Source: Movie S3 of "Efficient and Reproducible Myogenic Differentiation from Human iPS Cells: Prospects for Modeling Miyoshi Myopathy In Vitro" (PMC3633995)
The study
The authors put a doxycycline-inducible MYOD1 transgene into hiPSCs (MyoD-hiPSCs) with a piggyBac vector, switch it on to push the cells towards skeletal muscle, and test the properties of the resulting cells, including for modelling a muscle disease, Miyoshi myopathy.

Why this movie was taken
It is one of the functional tests of the induced cells. MyoD-hiPSCs were differentiated for 7 days, then C2C12 mouse myoblasts were seeded onto them in DMEM with 5% horse serum and the co-culture was filmed by time lapse. Red is mCherry, co-expressed with the MYOD1 transgene, and marks human cells; green is GFP, expressed constitutively by the mouse cells. There is one panel, apparently fluorescence over a transmitted-light image. The white arrow was added by the authors. Images were probably taken every 1 h (the methods wording is unclear); the printed clock and scale bar are not clearly readable.

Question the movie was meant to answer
How do the red human cells and the green mouse cells behave towards each other over time in the same dish?

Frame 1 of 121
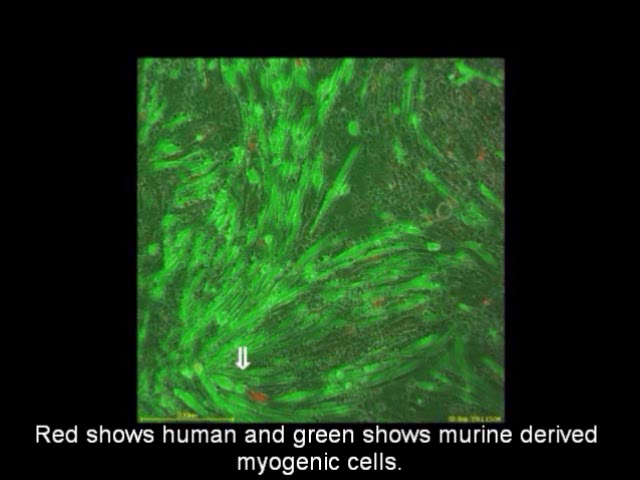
The system is a mixed culture of two muscle-forming populations, in which each cell's origin can be read from its cytoplasm. In the human cells, the MYOD1 transgene should switch on the muscle programme, and mCherry made with it marks them; the C2C12 mouse myoblasts carry constitutive GFP. From other work, low-mitogen medium such as 5% horse serum makes myoblasts leave the cell cycle, elongate, align, adhere and fuse through myomaker and myomerger into multinucleate myotubes, and human myoblasts can form hybrid myotubes with C2C12 cells (PMC6695424). Fusion mixes cytoplasm, so a human–mouse hybrid should carry both reporters within one continuous outline. The experiment therefore asks whether the induced human cells recognise mouse myoblasts as fusion partners or merely lie beside them.

At the start, the mouse cells are already crowded and aligned, with spindle-shaped GFP cells packed into curving streams. A few are rounded, perhaps dividing, loosely attached or dying. One long, straight GFP cell could be an early myotube, but nuclei cannot be counted here. Cells with clear mCherry are sparse, yet many areas without GFP show dense cell texture in transmitted light and a trace of mCherry, so they are probably human monolayer with weak reporter rather than bare dish. The brightest human cell, near the arrow, is short and compact, with a spindle-shaped mouse cell toward each end. The two reporters look separate there, so contact is plausible but fusion is not shown. One rounded body at the base of the streams already gives both signals; it is more like a loose cell or overlap than a myotube, a warning that colocalisation alone can mislead.

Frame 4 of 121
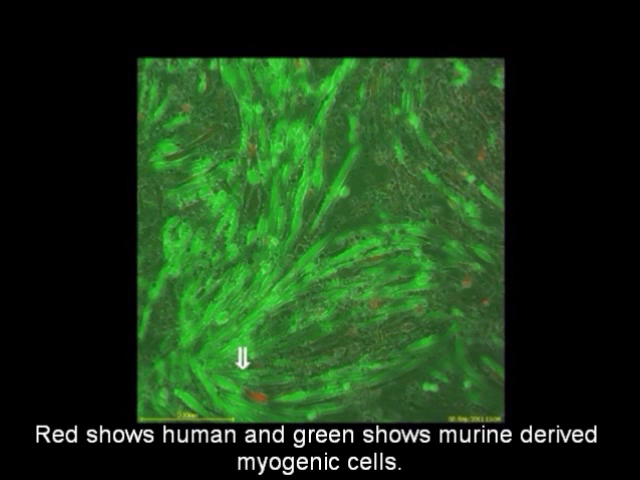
The mouse myoblasts are still motile and rearranging within their streams, while the human cell below the arrow barely moves. The first three frames are nearly identical and the change comes in the last step, so the movie's opening probably holds one image and frame number is a poor guide to speed here. Above the main stream, GFP cells have shifted into longer, more separate strands, and toward the left edge some now curl around a small gap. Where a rounded GFP cell sat beside the long straight cell, there is now an elongated one, probably the same cell spreading, though a neighbour could have moved in. The straight cell itself stays put, as a well-anchored cell or early myotube would.

The arrowed human cell remains compact, with strong mCherry and no evident GFP, so there is still no sign of cytoplasmic mixing. A few mCherry patches elsewhere are newly visible, through migration, rising expression or a focus change.

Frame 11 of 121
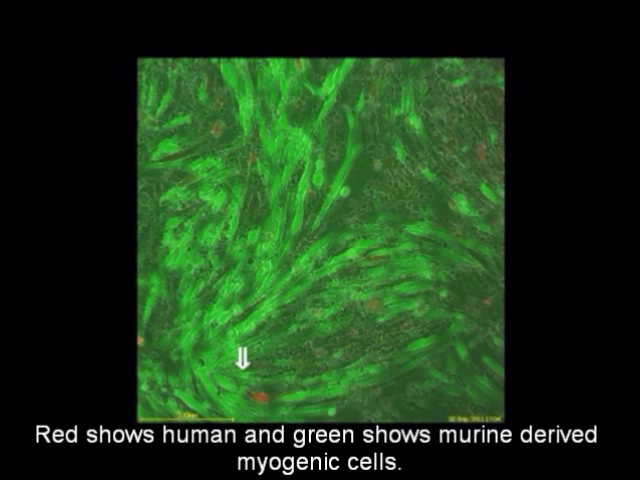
The mouse myoblasts keep remodelling their sheet while the arrowed human cell stays anchored. All the visible change comes in one step at the end of this interval, so the movie seems to hold each image for several frames, not just the opening one; this step may span an hour or more of crawling. The GFP ring near the left edge has opened into a loose patch, so it was a passing arrangement of motile cells, and a rounded GFP cell in the upper stream is gone, having spread, moved or detached.

The long straight mouse cell now appears continuous with the GFP cell beyond its upper tip. End-to-end contact is a common prelude to myotube growth, but two cells sharing GFP cannot reveal whether their cytoplasm has joined.

The arrowed human cell keeps its mCherry and gains no evident GFP, so hours of close contact have not yet visibly mixed contents. Other mCherry patches shift or fade, probably through movement or focus.

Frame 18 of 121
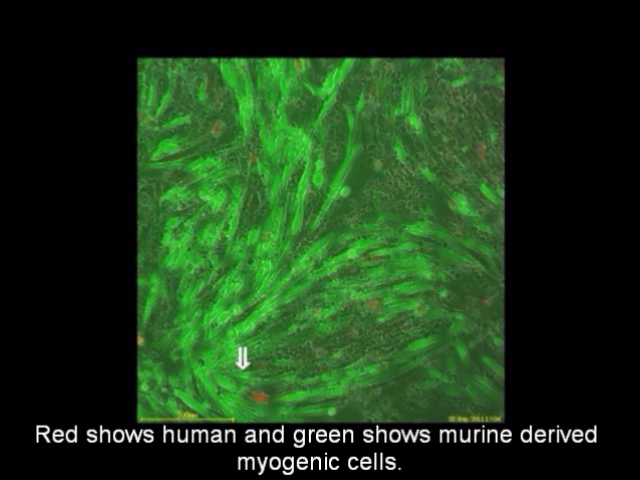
Neither population visibly changes over this interval. The mouse streams, the rounded GFP cells and the long straight mouse cell all keep their shape and place, and the arrowed human cell keeps its compact mCherry body with no evident GFP. Myoblasts that had just been crawling and respreading would hardly all stop at once, and the partly legible stamp looks the same, so this is probably one held image rather than a resting culture. The stillness is therefore no evidence that the human cell resists fusion, nor that the straight mouse cell has stabilised as a myotube.

This also tempers my earlier remark about "hours" of contact without mixing: only two visible steps have occurred so far, so the real elapsed time may be short. From other work, myoblasts usually need many hours of alignment and adhesion before they fuse, so separate reporters are still expected at this stage.

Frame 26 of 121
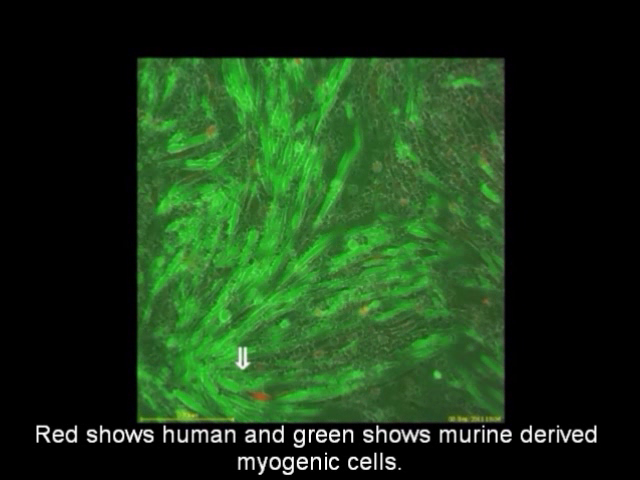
The mouse myoblasts are still crawling and changing shape, and some may still be dividing, while the arrowed human cell stays anchored. Two abrupt steps occur here, and the stamp, as far as it can be read, advances about two hours, supporting hourly images; contact has probably lasted only about four hours. In the first step, several GFP cells round up within the streams. By the second, one of them in the upper stream is gone, a turnover that would suit mitosis, though no daughter pair is resolved and detachment is possible.

The rounded GFP cell beside the long straight mouse cell now seems to lie on its shaft, as a bulge. It may have adhered as a step toward fusion, or simply moved across it. The straight cell's apparent link to the GFP cell beyond its tip looks interrupted, weakening the case for a joined myotube.

The arrowed human cell looks slightly more pointed but keeps mCherry without evident GFP. In the lower part of the arching stream, another human patch that had been mCherry-only is met by a mouse cell in the first step and gives both signals in the second. Fusion could begin this way, but the patch is compact and touches the GFP cell only at one end, so overlap is at least as likely. A round mCherry body elsewhere comes and goes within these steps, probably a loose or dying human cell.

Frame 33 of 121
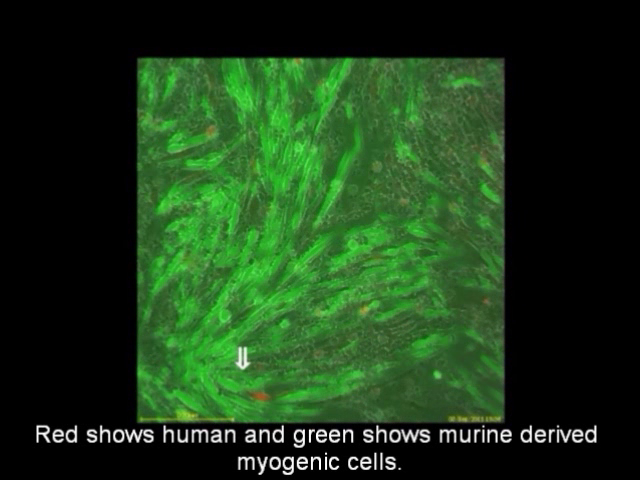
Neither population visibly changes over this interval. The mouse streams, the bulge on the long straight GFP cell and the rounded cells in the lower stream all stay put, and the arrowed human cell keeps its slightly pointed mCherry body with no evident GFP. The stamp, as far as it can be read, does not advance, so this is almost certainly one held image. It adds no contact time in which fusion could have occurred, and the persistence of the bulge says nothing about whether that cell has adhered.

The small human patch in the lower part of the arching stream, against the end of a GFP cell, still gives both mCherry and GFP signal, but only because the image is held. It is compact rather than elongated like a myotube, so a human cell or fragment overlapping a mouse cell is more likely than a hybrid. Spread of both reporters along one continuous outline would be better evidence of fusion.

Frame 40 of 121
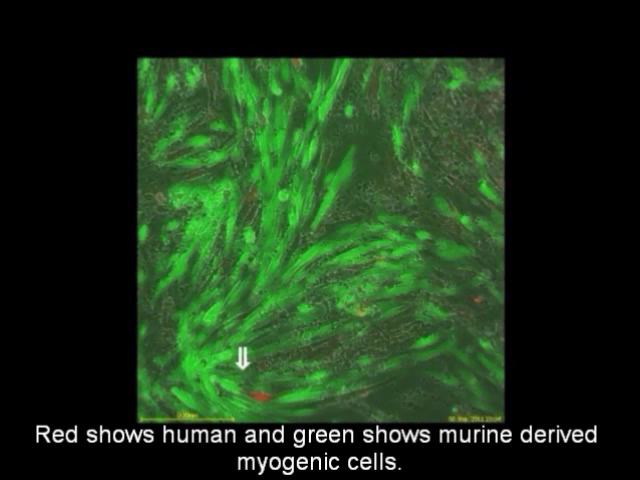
The mouse myoblasts are still changing shape as individual cells, and the arrowed human cell remains a separate neighbour. There are two abrupt steps, a modest one at the start and a much larger one at the end. The stamp suggests that the second skips about two hours rather than one; the diffuse GFP haze between cells also drops then, so a focus or exposure change sharpens some outlines. The long straight mouse cell shortens from its upper tip and broadens into a spindle, and its bulge is no longer distinct. Such retraction suits a motile myoblast better than the anchored early myotube I proposed, although its nuclei remain unresolved. Several GFP cells in the upper stream are now rounded or plump, through division or loosened adhesion, and the bright rounded cell beyond the lower stream has gone.

The arrowed human cell flattens slightly along the mouse stream but shows no evident GFP, so alignment is plausible and fusion still unsupported. A narrow mCherry patch lies in a gap in the upper stream, where elongated cell bodies are visible in transmitted light, probably human cells between the mouse strands. The small dual-signal spot persists but stays compact, still favouring overlap.

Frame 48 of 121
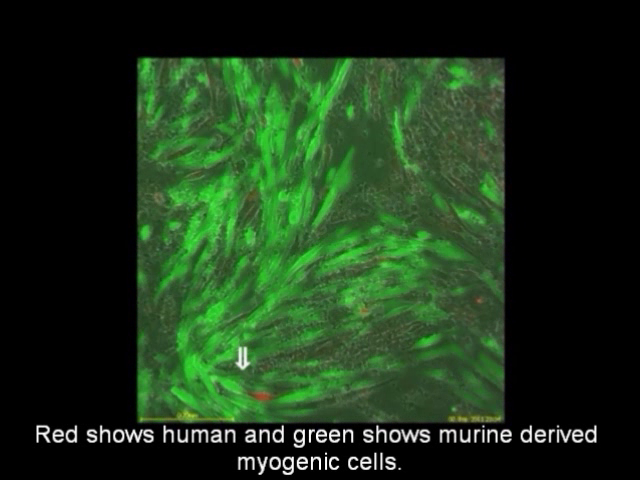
The mouse myoblasts spread and lengthen, while the arrowed human cell remains a separate neighbour that is beginning to taper along their stream. All the change again comes in one step at the end, so this is a single new time point after a held image. Several rounded or plump GFP cells in the upper stream become less distinct or narrower, probably by respreading, which makes lasting detachment less likely for them. To the right of the upper stream, two GFP cells now form a nearly continuous thin strand; elongation and end-to-end contact suit myoblasts preparing to fuse, but shared GFP cannot show joined cytoplasm.

The human cell's mCherry body is slightly longer and more pointed, probably from adhesion and cytoskeletal alignment with its mouse neighbours, and still has no evident GFP. The small dual-signal spot in the lower stream now looks mostly mCherry. A true hybrid should not lose GFP so quickly, so this strengthens the overlap explanation.

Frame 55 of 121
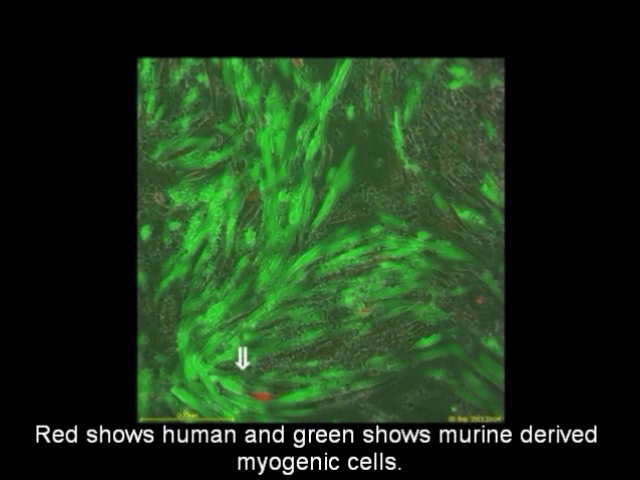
Neither population visibly changes over this interval. The mouse streams, the thin GFP strand to the right of the upper stream and the small mCherry spot in the lower stream all keep their shape and place, and the stamp, as far as it can be read, does not advance. Motile myoblasts would not all stop together, so this is almost certainly another held image, adding no contact time in which cells could align or fuse.

The arrowed human cell still has mCherry without evident GFP and still lies against its mouse neighbours. Its mCherry outline looks a little blunter than before although nothing else moves, so compression alone can alter its apparent tips. That weakens my earlier reading that the cell was tapering along the stream; only a clear lengthening that persists across new time points would support alignment.

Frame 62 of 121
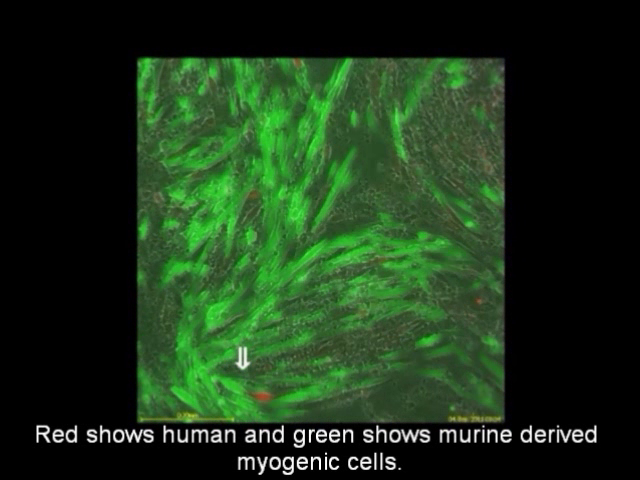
The mouse myoblasts are still exchanging neighbours and sorting into narrower parallel strands, while the arrowed human cell stays unfused. All of this happens in one step at the start, after which the image is held. The date stamp appears to roll past midnight, so an hour or more of crawling is compressed into that step. GFP cells to the left of the main stream regroup and open gaps between strands, and the lower stream looks more finely aligned, as expected of myoblasts adhering side by side.

The former long straight mouse cell now looks like two GFP cells lying in parallel, so its earlier broadening may have been a neighbour sliding alongside rather than one cell changing shape. The thin GFP strand right of the upper stream loses its lower end, which weakens my reading of stable end-to-end contact.

The arrowed human cell keeps its position and mCherry, without evident GFP. The small mCherry spot in the lower stream nearly fades, more like a loose fragment or a cell leaving focus than a growing hybrid.

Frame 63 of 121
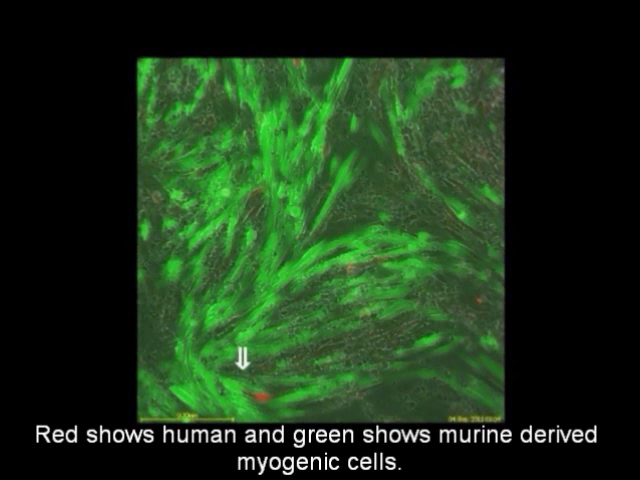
The mouse myoblasts keep sliding into tighter bundles in another single step. In the arching stream, GFP strands draw into longer, smoother bands, as expected from side-by-side adhesion, while the GFP strand at the upper left breaks into shorter pieces. Two smooth, rounded GFP cells now stand out within the upper sheet, through mitosis or loosened adhesion, so not every mouse cell is settling toward fusion.

Human cells are also being rearranged. The mCherry body in the upper stream's gap thins to a narrow arc, while a compact mCherry patch appears beside a thin mCherry streak on the arching stream. The streak follows the mouse strands, suggesting shared alignment, but overlap could give the same picture.

The small spot in the lower stream is visible again with both signals, so its fading was probably a change of focus or overlap rather than loss. The arrowed human cell gains a slight upward corner, perhaps spreading, but no evident GFP.

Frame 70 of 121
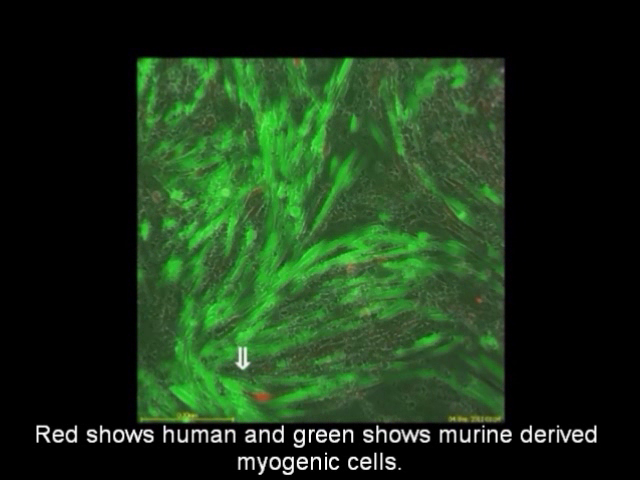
Neither population visibly changes over this interval. The mouse bundles in the arching stream, the two rounded GFP cells in the upper sheet and the mCherry streak lying along the mouse strands all keep their shape and place, and the stamp, as far as it can be read, does not advance. This is almost certainly another held image, so it adds no contact time for adhesion or fusion. The rounded cells' persistence therefore cannot separate mitosis from loosened adhesion. From other work, mitotic rounding lasts roughly an hour, so a daughter pair at the next new time point would favour division.

The arrowed human cell still lies against its mouse neighbours with mCherry and no evident GFP. Its slight upward corner looks softer although nothing else moves, so that corner is weak evidence that the cell was spreading; compression could account for it.

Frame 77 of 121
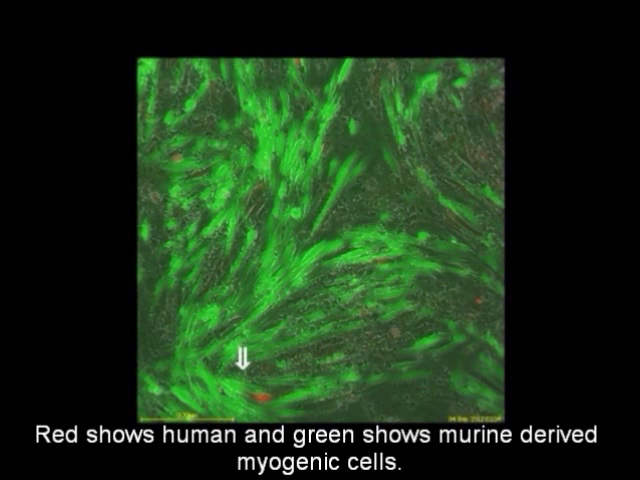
The mouse myoblasts continue to shear past one another while staying in streams, and the arrowed human cell remains separate. All of this happens in one step at the start, after which the image is held. A gap opens in the upper GFP sheet around one rounded mouse cell, which persists into the new time point with a smaller round GFP body now beside it. This could be a late division, but their unequal size and the crowding also allow a neighbour moving in or loosened adhesion. The two parallel GFP spindles to the right now diverge at their upper tips, supporting two adjacent cells rather than one myotube.

The compact mCherry patch on the arching stream disappears while the aligned streak remains, and another patch appears in the upper-left sheet. The streak therefore looks more anchored than the patch, though focus could contribute. The arrowed human cell broadens slightly along its mouse neighbours, still without evident GFP, so contact continues without visible cytoplasmic mixing.

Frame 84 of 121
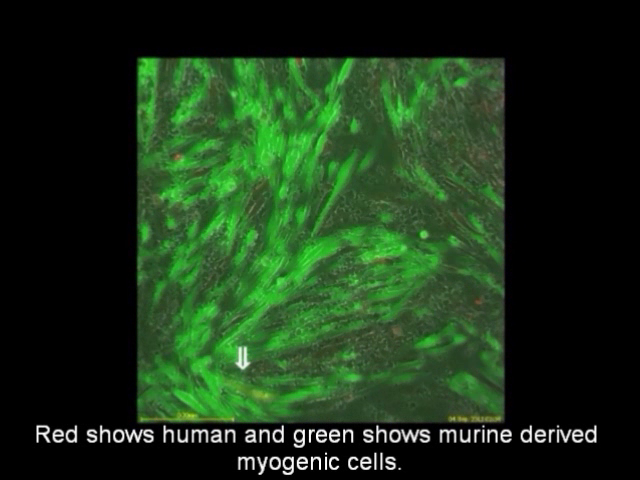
The arrowed human cell now appears to fuse with the mouse myoblast at its end beneath the arrow. In one step at the start of the interval, after about 11 hours by the stamp, the compact mCherry-only body is replaced by a longer, tapering body carrying both reporters, and the image is then held. The exchange is reciprocal. The spindle-shaped mouse cell that had lain against this end of the human cell since the start loses its bright outline: its GFP falls by about a sixth and mCherry appears along it. Where the human cell lay, mCherry peak signal drops by almost half and GFP rises by about two thirds. The total mCherry signal in the body falls by only about a tenth, as expected of redistribution into a larger volume rather than loss.

A mouse cell sliding over the human cell would explain GFP moving one way, but not mCherry moving the other at the same moment. From general diffusion rates, soluble proteins should mix within minutes to tens of minutes once membranes open, so mixing would look abrupt at hourly sampling. The mouse spindle at the human cell's other end stays GFP-bright and separate. This is still one new time point, and nuclei are not resolved, so the hybrid must persist and move as one body.

Elsewhere the mouse streams tighten, and a rounded GFP cell appears beyond the arching stream, possibly dividing or loosened.

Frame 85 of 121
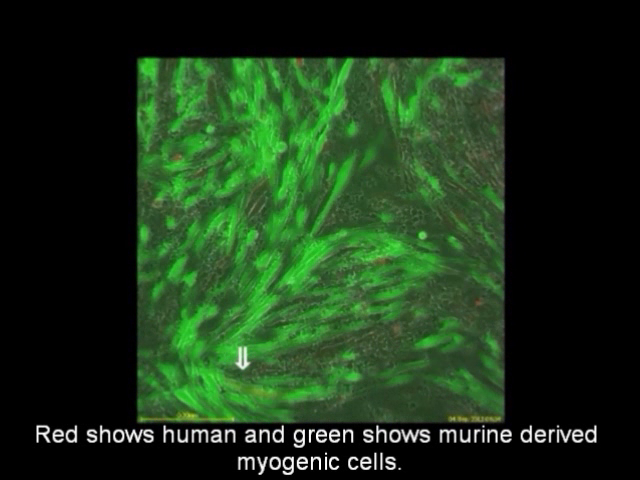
The human–mouse hybrid below the arrow persists into a second time point, which strengthens the case for fusion. The dual mCherry and GFP signal still lies along one tapering outline in the mouse stream, but it is now fainter, thinner and more evenly drawn out, with no compact mCherry body re-emerging. A mouse cell merely crossing over the human cell would be likely to uncover it again as it moved on. The fading suits both reporters continuing to spread through a longer shared cytoplasm, perhaps as more mouse cells join, though focus or a persistent overlap could also contribute.

Around it, the mouse myoblasts shear into more distinct bundles, opening a gap at the base of the main stream. Two GFP cells newly round up in the upper sheet, while the rounded cell beyond the arching stream persists without a resolved daughter pair, so division there remains unproven. The mCherry streak on the arching stream stays in place without evident mixing.

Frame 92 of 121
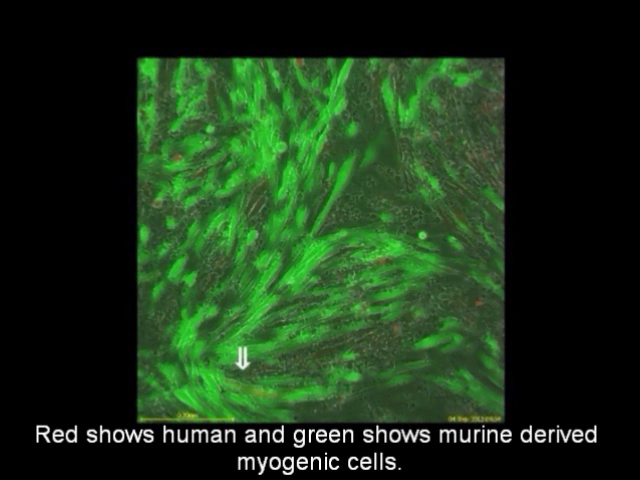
Neither population visibly changes over this interval. The mouse bundles, the gap at the base of the main stream and the rounded GFP cells all keep their shape and place, and the stamp, as far as it can be read, does not advance. This is almost certainly another held image, so the rounded cells' persistence says nothing new about division or loosened adhesion.

The apparent human–mouse hybrid below the arrow still carries mCherry and GFP along one tapering outline, but the case for fusion still rests on two time points rather than three. Its faint mCherry neither spreads nor fades further here, so my suggestion that more mouse cells were joining remains a guess: dilution from a single fusion, thinning of the cell or a focus change would fit as well. A stronger test would be the two reporters moving together when the surrounding myoblasts next shift.

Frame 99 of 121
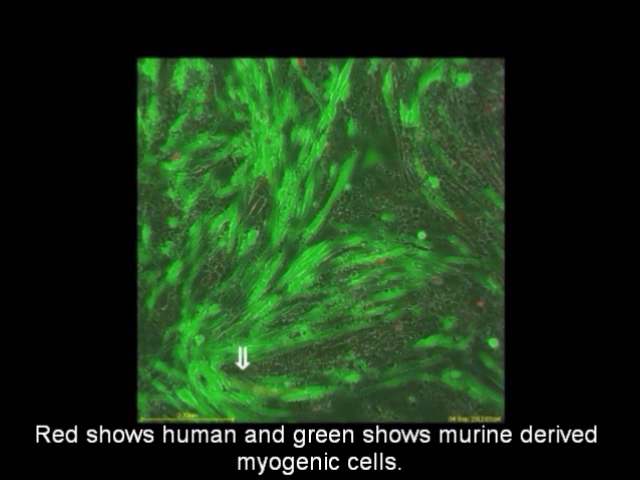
The human–mouse hybrid below the arrow holds its mixed contents into a third time point, as expected if the two cells now share one cytoplasm. The mouse myoblasts around it shift in a single step, after which the image is held. Just left of the hybrid, the stream bends around a small gap, yet mCherry and GFP still overlap along the same low, tapering body. The mCherry is faint and a little patchier, and no human-only cell separates out. A passing mouse cell is now a poorer explanation, though stable overlap remains possible, and the hybrid moves too little to test whether both reporters travel together.

The rounded GFP cell beyond the arching stream also persists for a third time point without resolved daughters, favouring loosened adhesion or death over ordinary mitosis. Rounded cells in the upper sheet disappear, probably by respreading or division, while new ones appear left of the arrow and along the right side. Turnover therefore continues alongside alignment.

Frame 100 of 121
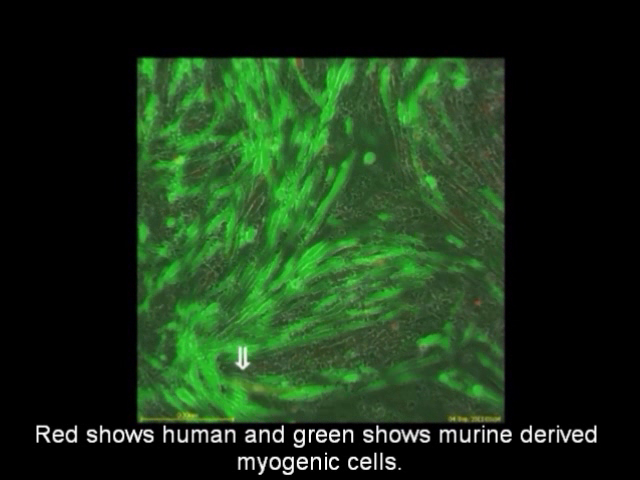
The human–mouse hybrid below the arrow keeps mCherry and GFP together into a fourth time point, while the mouse myoblasts rearrange around it in another single step. Its mCherry is slightly clearer along the same tapering body, so the earlier fading was probably partly focus or cell thickness rather than steady dilution by further fusions. Beneath it, the flanking GFP cells pull away and leave a zone without GFP, yet the hybrid keeps its GFP along with its mCherry. Neighbours sliding past are therefore a weaker explanation for the mixed signal, though a mouse cell lying stably over it is not fully excluded.

A second candidate appears in the upper-left sheet, where a compact mCherry patch now adjoins a small, bright spot with both signals. Fusion could begin this way, but part of the patch remains mCherry-only, so a mouse cell sliding over it is at least as likely. The mCherry streak on the arching stream, until now mostly free of GFP, also begins to give more GFP signal.

GFP cells in the upper-left sheet draw into thinner strands with wider gaps, probably through contraction and migration. The rounded cell beyond the arching stream is gone without resolved daughters, suiting detachment, and another rounded GFP cell appears in the gap right of the upper sheet.

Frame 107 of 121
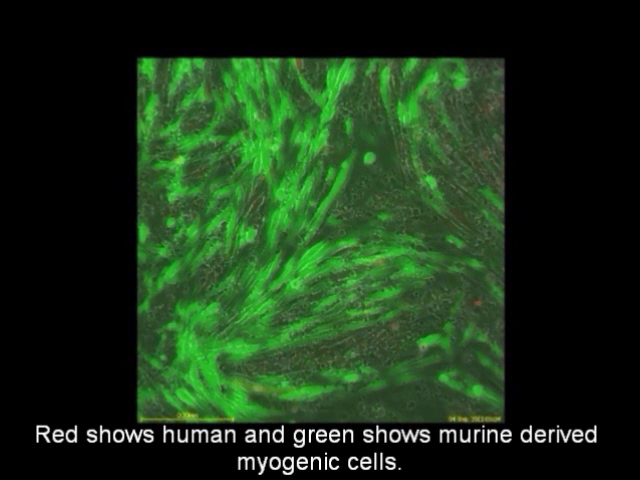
Neither population visibly changes over this interval. The mouse strands, the rounded GFP cell in the gap right of the upper sheet and the second dual-signal candidate at the upper left all keep their shape and place, and the stamp, as far as it can be read, does not advance. This is almost certainly another held image, so it adds neither contact time nor a fifth time point for the hybrid.

The authors' arrow disappears, exposing the hybrid's surroundings. The gap it partly covered lacks GFP but is not bare: transmitted light shows dense, elongated cell texture, with a trace of mCherry, so it is probably occupied by human cells with weak reporter. A mouse GFP cell lies along its upper edge. The hybrid therefore lies between the mouse stream and a probable human layer, with mCherry and GFP still overlapping in its tapering body. No bright mCherry-only cell was hidden under the arrow, which modestly supports shared cytoplasm, although a thin mouse cell lying stably over a human one remains possible.

